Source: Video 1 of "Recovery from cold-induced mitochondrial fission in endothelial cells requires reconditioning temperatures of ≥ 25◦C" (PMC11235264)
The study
The authors keep confluent primary porcine aortic endothelial cells at 4 °C for 48 h in Krebs-Henseleit buffer with glucose and the iron chelator deferoxamine, then rewarm them in culture medium at different temperatures, as a model of reconditioning donor organs. They test mitochondrial shape, ATP, metabolic activity, monolayer integrity and wound repair.

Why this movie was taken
It is the 37 °C rewarming condition of a scratch assay; another movie shows rewarming at 25 °C. The monolayer was scratched with a sterile tip directly after the cold incubation, then filmed for 2 h at 37 °C (reconditioning) and 18 h at 37 °C (re-culture). Phase contrast, 20x objective, single panel, no fluorescent marker; grey levels show cell outlines and texture only. The movie opens with a text card. A clock in minutes and the condition are printed top left; the last frame reads 1200 min. The frame interval is not stated. Scale bar 50 µm.

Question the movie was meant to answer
How do the cells bordering a scratch, and the scratch area itself, behave over time at 37 °C after cold storage?

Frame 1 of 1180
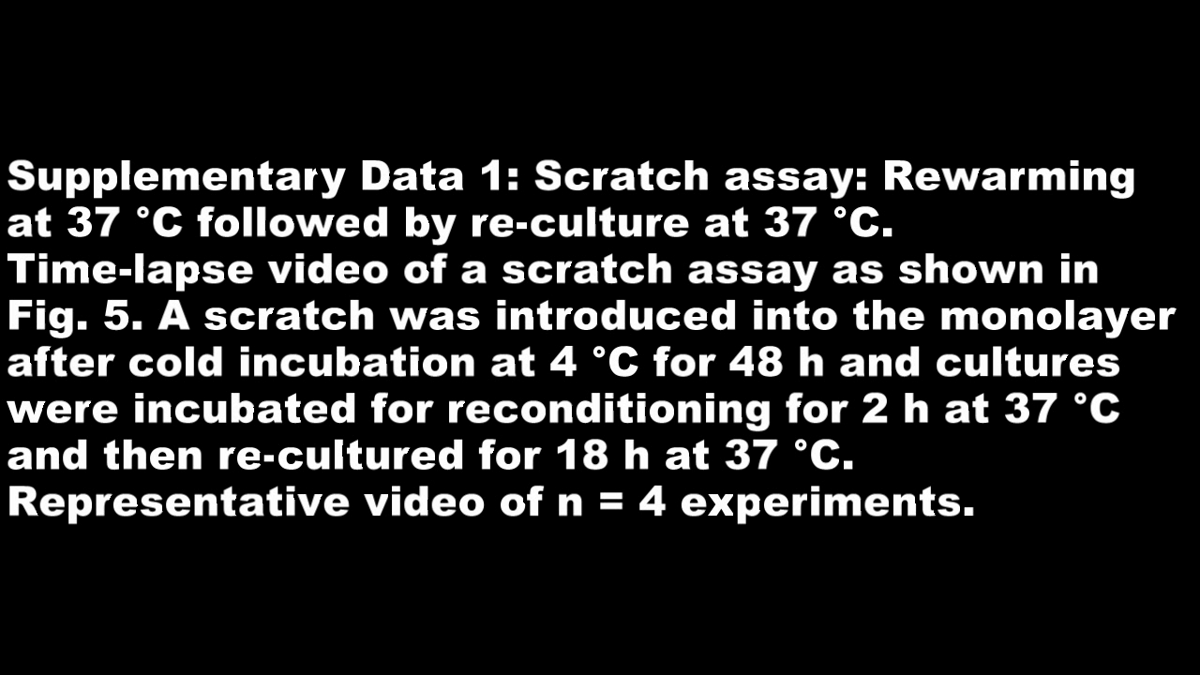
The system is a confluent sheet of porcine aortic endothelial cells, the single-cell lining of an artery grown in a dish. Each cell is held to its neighbours by VE-cadherin junctions tied to cortical actin and to the substrate by integrin adhesions. In other endothelial monolayers, a scratch frees one side of the border cells. Calcium and growth-factor signals then activate Rac, actin polymerisation pushes out lamellipodia, and myosin pulls the cell body forward while junctions drag the followers along. Spreading and migration do most of the early closing, with division contributing later.

All of this costs ATP and needs a dynamic cytoskeleton. In earlier work on these same cells, 48 h at 4 °C with deferoxamine fragmented mitochondria, depolymerised microtubules and cut ATP to about a third, yet injured fewer than 1.5% of cells; mitochondria re-fused within an hour at 37 °C (PMC8802553). Abrupt return to 37 °C still restores energy demand at once, perhaps ahead of that recovery. The experiment asks whether border cells can hold their adhesions and repair the gap under that load.

This frame is only the text card, which confirms the protocol and that the movie represents four experiments. No cells are visible, so their condition and the wound's starting width remain unknown.

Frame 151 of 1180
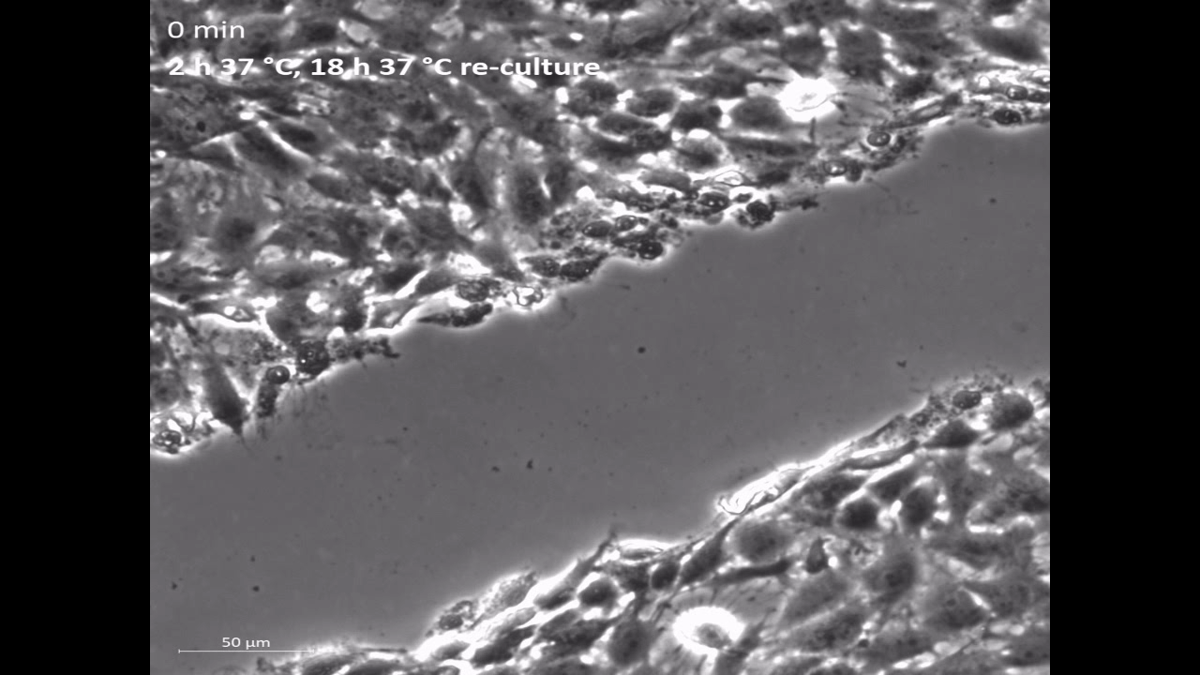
The endothelial sheet starts rewarming with a fresh wound about 85 µm across, roughly a few cell widths, and no border cell has yet spread a broad lamellipodium into it. The scratch removed cells cleanly, so closure must come from the two margins.

Many cells on the upper margin are compact, dark and granular with sharp, refractile bodies; these were probably torn or killed by the tip, and may have to be shed or bypassed before intact cells behind them can advance. Fine threads projecting from this margin are more likely retraction fibres or torn adhesions than new protrusions. On the lower margin, slender cells lie along the cut, perhaps dragged or recoiled.

Behind both margins the cells remain attached, so the monolayer largely survived the cold. Bright seams between them suggest partly retracted cells, although phase halos exaggerate this. One strongly rounded cell in each sheet could be detaching or dividing; a single frame cannot say.

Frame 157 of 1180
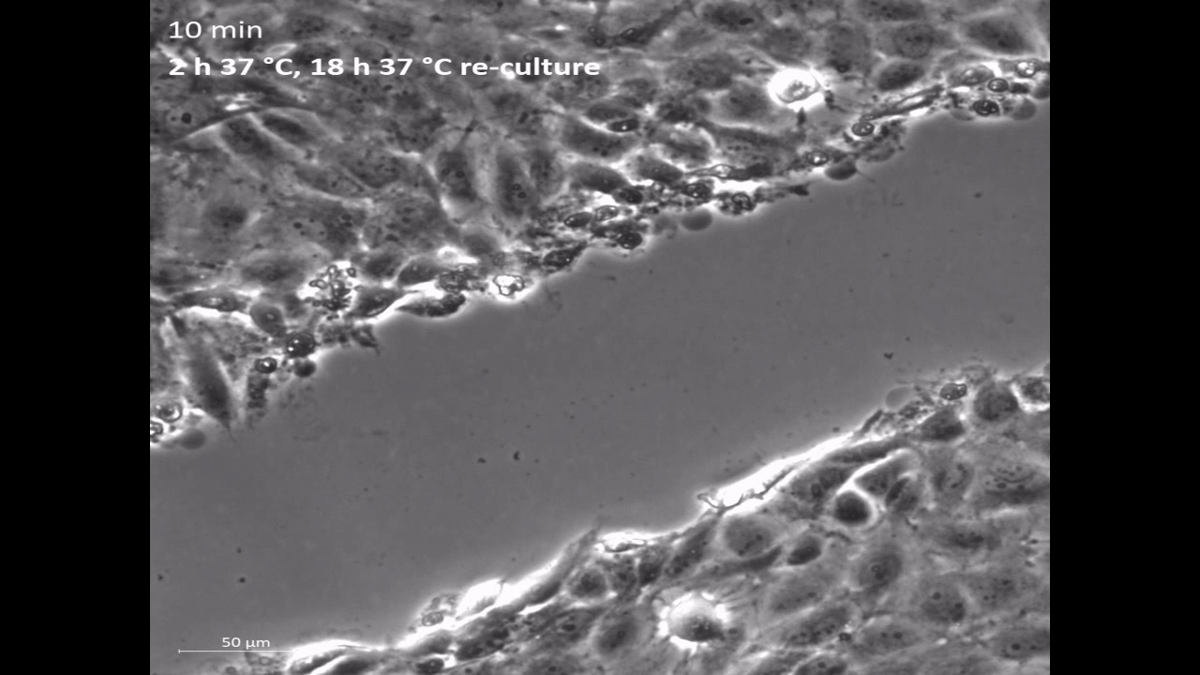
The surviving sheet appears to be regaining its flat, spread shape within ten minutes of warming, while damaged border cells deteriorate and the wound stays open. Behind the upper margin, many of the bright seams between cells have narrowed or gone, and nuclei and nucleoli now show through thinner cell bodies. Probably actin-driven spreading and ion pumping resume as ATP turnover rises, which would fit the earlier idea of partial, reversible retraction; a focus change may exaggerate it.

Along the cut, smooth, pale round blebs have ballooned from several granular cells, mostly on the upper side. Blebs of this kind suggest membrane detaching from a failing cortex and swelling with water, as in necrotic injury from the scratch, perhaps worsened by rewarming. Just behind this margin, one cell has become a cluster of refractile vesicles, suggesting violent blebbing or death.

Neither margin has advanced measurably, and no broad lamellipodium is visible. The fine threads have largely faded, favouring retraction fibres over protrusions.

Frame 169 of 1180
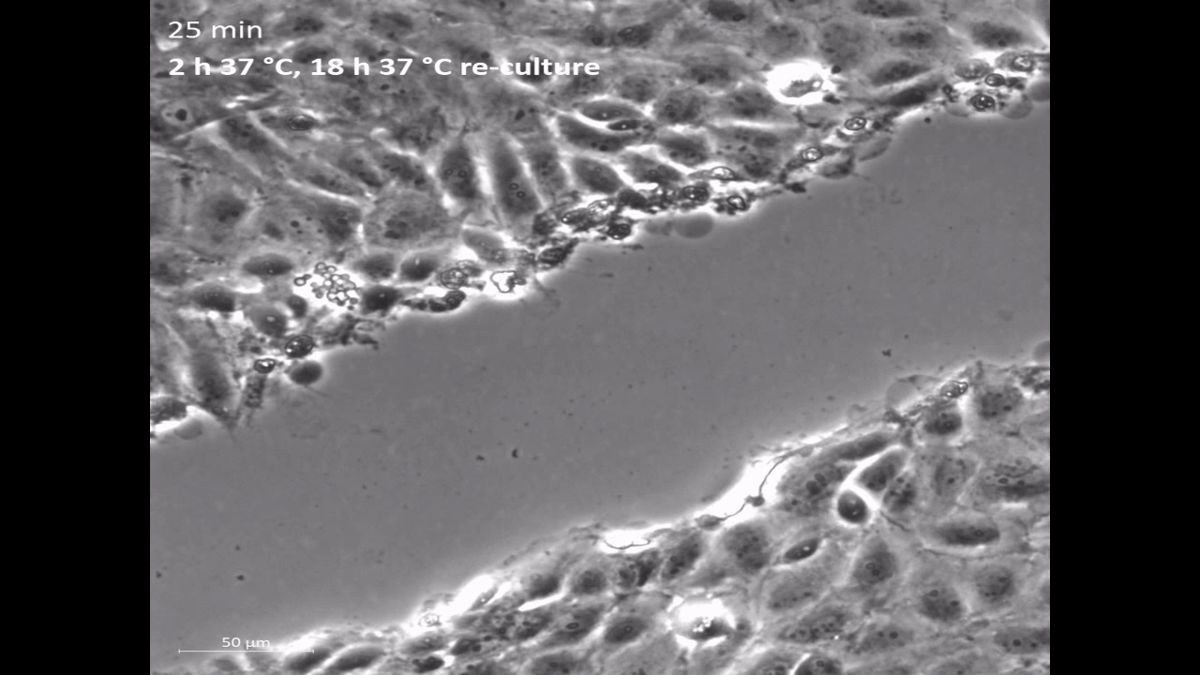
Most of the sheet is still not repairing, but one lower border cell is beginning to respond. Cells behind the upper cut look compact and under tension rather than spread, and the gap has narrowed by only a few µm by 25 min. There, bright seams again separate cells with darker, thicker-looking bodies, mostly appearing after 15 min. Renewed actomyosin contraction or incomplete recovery of volume control could explain this, but focus also sharpened, so my earlier reading of steady respreading was too confident.

The blebbing cell just behind that margin has resolved into a loose cluster of separate round vesicles. This fragmentation suggests apoptosis-like disintegration, though phase contrast cannot identify the pathway. Some smooth blebs persist or have enlarged along both edges, consistent with continued swelling of injured cells.

On the lower margin, the bright ridge of slender cells has partly thinned, leaving a ragged edge and a dark strand. A slender cell at the cut has flattened into a thin, ragged apron over its own edge, probably the first step toward a lamellipodium, although detachment of dead material could add to the change. Neither rounded cell has divided; the lower one keeps its bright halo, but its long radiating fibres have shortened.

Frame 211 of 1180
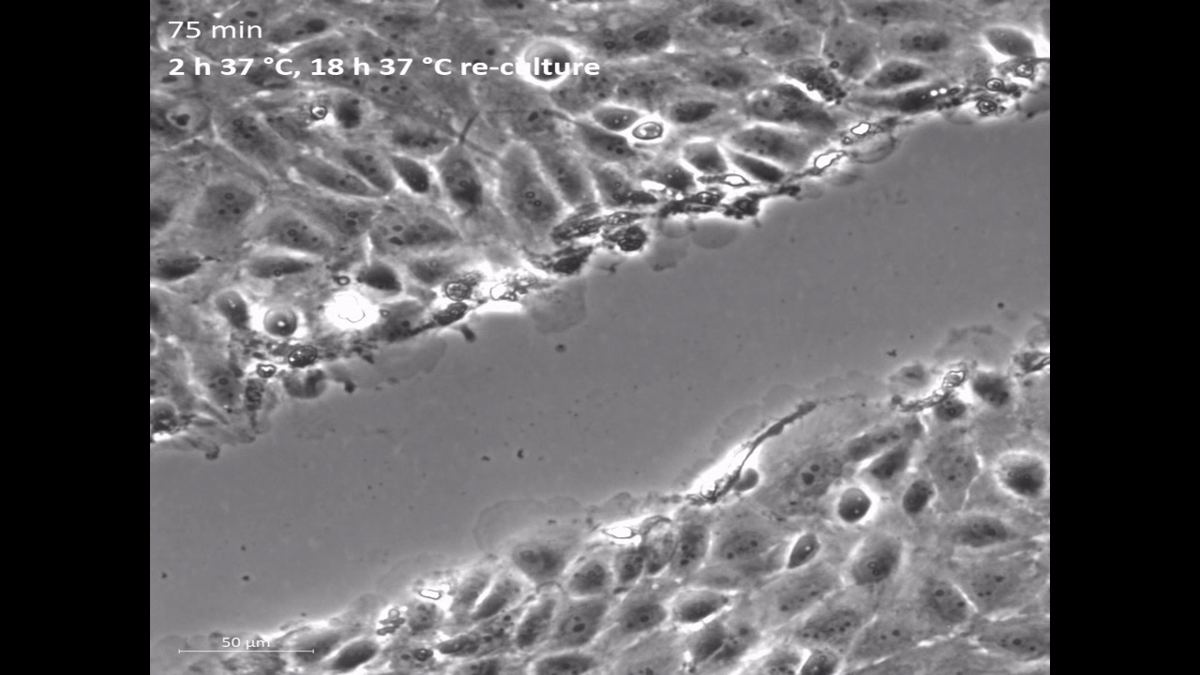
Repair has now begun: surviving border cells are crawling over the bare dish, with the lower margin leading. From about 30 min one lower cell opens a thin, broad lamellipodium, which reaches roughly 15-20 µm by 45 min and then keeps spreading both forward and sideways. Its neighbours follow, and the cell behind the dark strand flattens beneath or beyond it. Rac-driven actin polymerisation with new integrin adhesions probably powers this, so these cells evidently have enough ATP to build protrusions, but nuclei and cell bodies have barely followed. About a quarter of the bare area is covered by 75 min.

The upper margin lags, sending a few flat sheets out between granular remnants from about 45 min. This supports the idea that damaged cells obstruct intact ones there.

Losses continue behind the edges. The upper rounded cell breaks up between 50 and 65 min and disappears, probably detached, leaving dark granular material; the lower one gives way to two bodies, either daughters or cells uncovered beneath it. The vesicle cluster condenses into one refractile mass.

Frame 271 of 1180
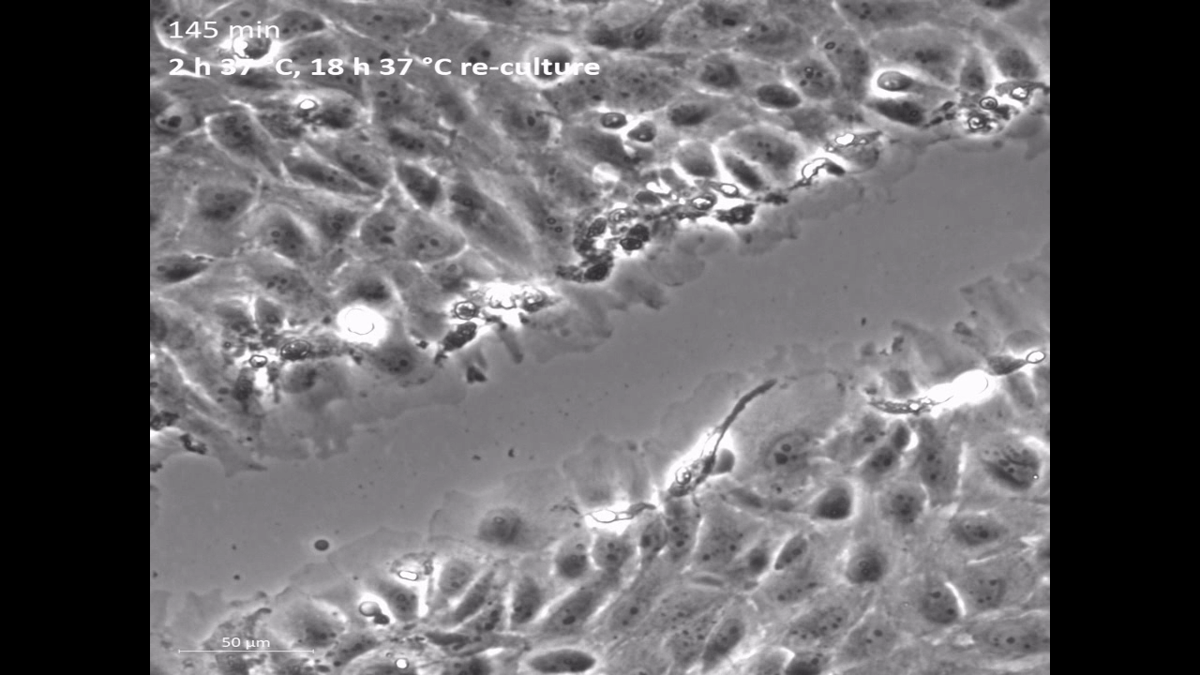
Both margins are now crawling, and the repair is turning from thin protrusions into movement of whole cells. Lamellipodia line much of the upper cut, emerging past and probably beneath the granular remnants. These remnants therefore delayed intact cells more than they blocked them, and the lower margin's lead has shrunk. The bare strip has narrowed by roughly a third to a half. Dark folds across the sheets, conspicuous from about 110 min, are probably membrane ruffles, where actin pushes membrane up that has not gripped the dish.

Several nuclei at the lower border have moved about 10 µm or more toward the wound, carrying the dark strand along, and cells behind the upper cut have elongated toward it. Myosin pulling against new adhesions probably drives this.

Injury continues alongside: near 95 min a lower border cell erupts into blebs and condenses into bright masses, while lamellipodia advance beyond it. The rounded cell in the lower sheet instead loses much of its halo and flattens partly, suggesting survival.

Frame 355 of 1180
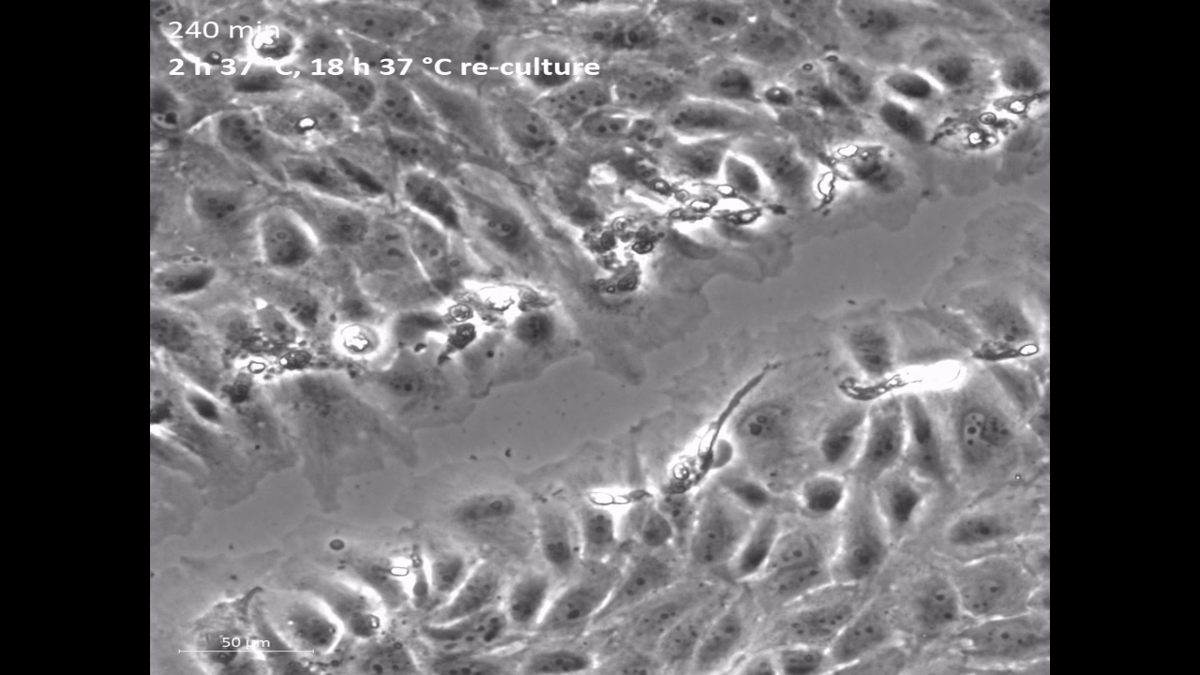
The border cells are now moving as whole cells, and the bare strip has roughly halved since 145 min, to about 10–30 µm. The narrowest places are where broad fans from the upper sheet approach the lower margin; I see no definite bridge yet.

Nuclei now sit on the wound side of the upper remnants, and one has advanced past the bright dead mass on the lower border. The debris has stayed nearly in place, so intact cells are bypassing it rather than shedding it first. Cells behind that mass are elongated toward the gap, probably drawn along by junctional pull, their own crawling, or both.

One upper cell extends a slender process along the wound at 155–170 min, then replaces it by 205 min with a ruffling sheet, probably testing adhesion before committing to a direction.

The refractile mass behind the upper border shrinks, consistent with death. The lower rounded cell is still compact, so my reading of flattening and survival was premature.

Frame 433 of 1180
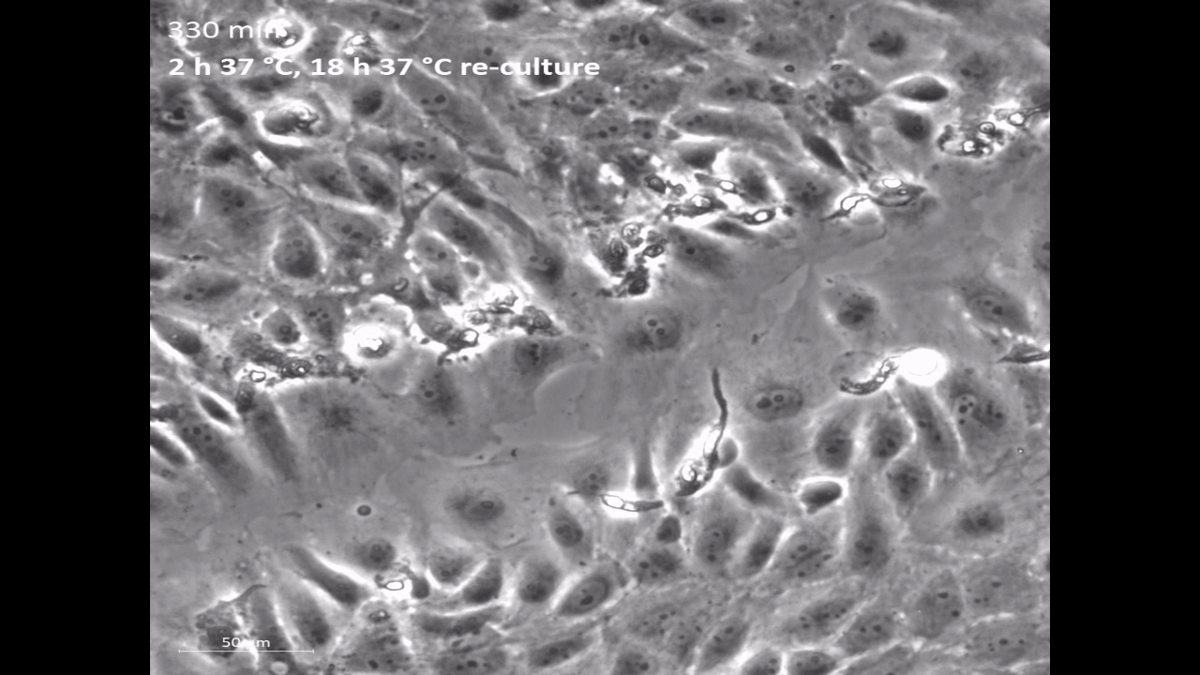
The two sheets have met, so most of the wound is now covered, although by broad, thin cells rather than a compact monolayer. Upper fans first appear to join the lower sheet near the dark strand at about 270-285 min, where the gap was already narrowest. The remaining strip then closes toward the upper debris by about 320 min, leaving a faint curved edge where lamellipodia abut or overlap. At least one small bare patch persists farther along.

Nuclei follow the protrusions: one with prominent nucleoli emerges from the upper remnants and moves roughly 20 µm, and a lower one advances about 15 µm. In other endothelial sheets, contact dampens Rac at the leading edge and lets VE-cadherin junctions form; phase contrast cannot show whether these contacts are sealed.

Behind the upper border, two cells divide while the last gap is closing. Each turns coarsely granular by about 305 min as its chromosomes condense; one shows two separating bars at 320 min, and the other a bar at 310-320 min that becomes two bodies by 330 min. Brief bright blebs flank both, as cortical contraction can produce. Some cells here therefore already complete mitosis, but about nine-tenths of the gap had closed first. Neighbours stretch into thin processes. The dead lower mass rounds into a ball, and the strand's tip swings across, probably dragged by the moving layer.

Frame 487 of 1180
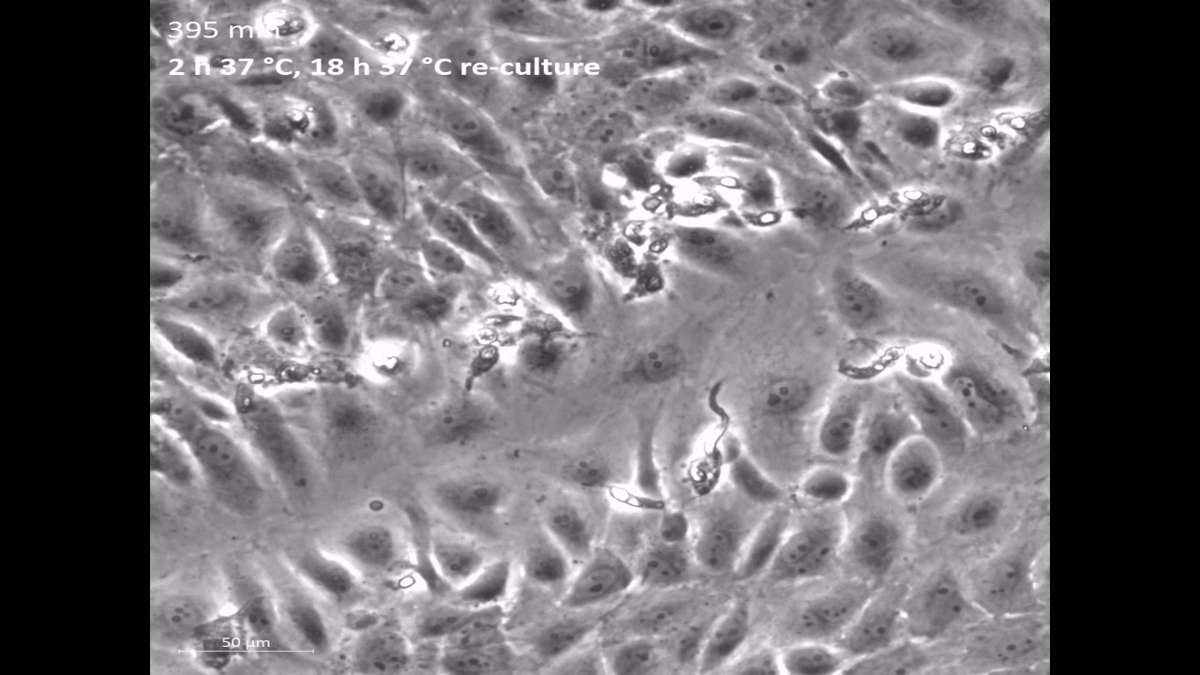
The repair is shifting from closing the gap to settling the thin cover over it. The small bare patch left beneath the upper debris fills within about the first half hour, and the curved edges where lamellipodia met fade, leaving no obvious open strip by 395 min. This fits cells overlapping or forming contacts, though phase contrast cannot show whether VE-cadherin has sealed them. Two nuclei from the upper side still drift about 10-15 µm into the former wound, but most others move little, so the cover remains sparse.

Behind the upper border, the daughters of the two recent divisions flatten and regain visible nuclei by about 340-355 min. The dark branched process beside them retracts by 340 min to a thin strand, and nearby bright gaps narrow as cells spread around it, so the strain there is at least partly reversible. One neighbour loses its nucleoli after about 365 min and turns coarsely granular by 380-395 min, which looks like chromosomes condensing for another division, although injury is not excluded.

The dead ball at the lower border collapses after about 370 min, probably losing its contents, while most debris stays stuck. A nearby living cell rounds up, but its nucleus and nucleoli remain visible, so mitosis is not established.

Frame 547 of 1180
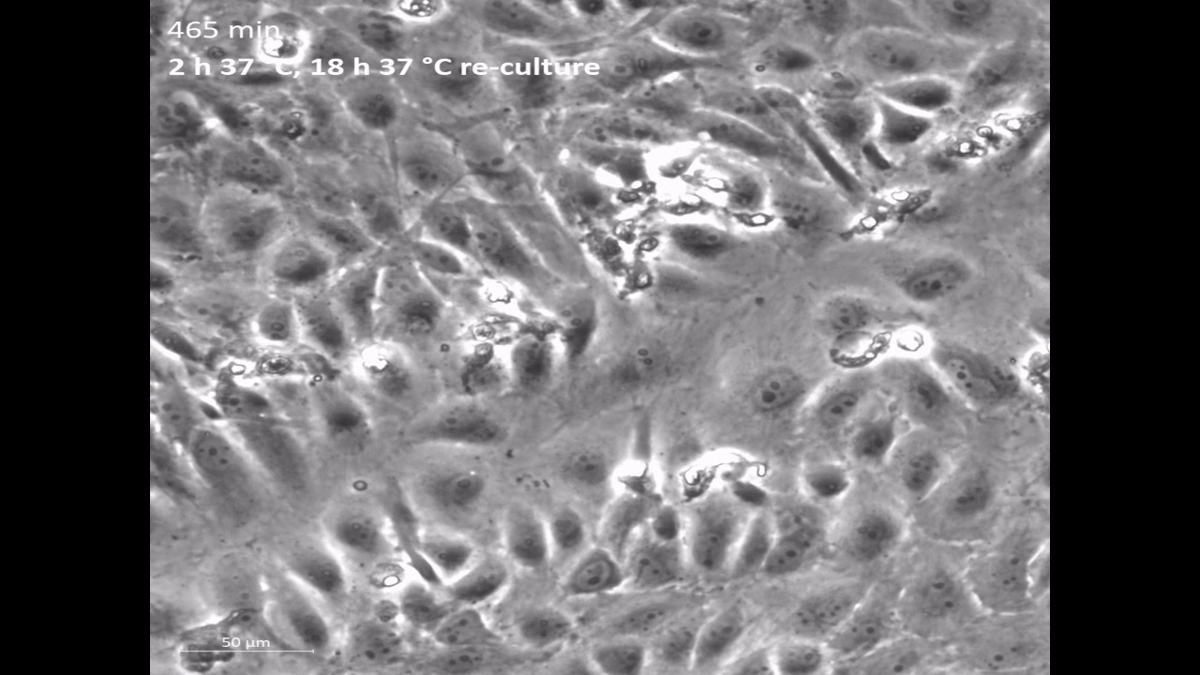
The thin cover is holding, and the cells are now adjusting shape and spacing rather than migrating far. No bare strip reopens over the 70 min. Most nuclei within the former wound shift only a few µm, although one on the upper side moves roughly 10-15 µm further in, so the middle stays sparsely populated. Contact on all sides has probably removed the free edge that drove directed crawling.

Behind the upper border, the coarsely granular cell divides. It draws in its edges with a ring of bright blebs at about 410-415 min, and by 425 min two compact, dark bodies lie about 20 µm apart, then flatten by 435-450 min. The blebbing therefore belonged to mitotic contraction and cytokinesis rather than death, and these cells add to the sheet behind the border rather than to the wound itself. Dark processes from neighbours still radiate from a point nearby, suggesting local tension.

The rounded living cell near the lower border flattens again by about 415-430 min without visibly dividing, so its rounding was reversible. The dark strand curls from about 415 min and folds onto its debris by 465 min, behaving like a passive remnant shifted by living cells.

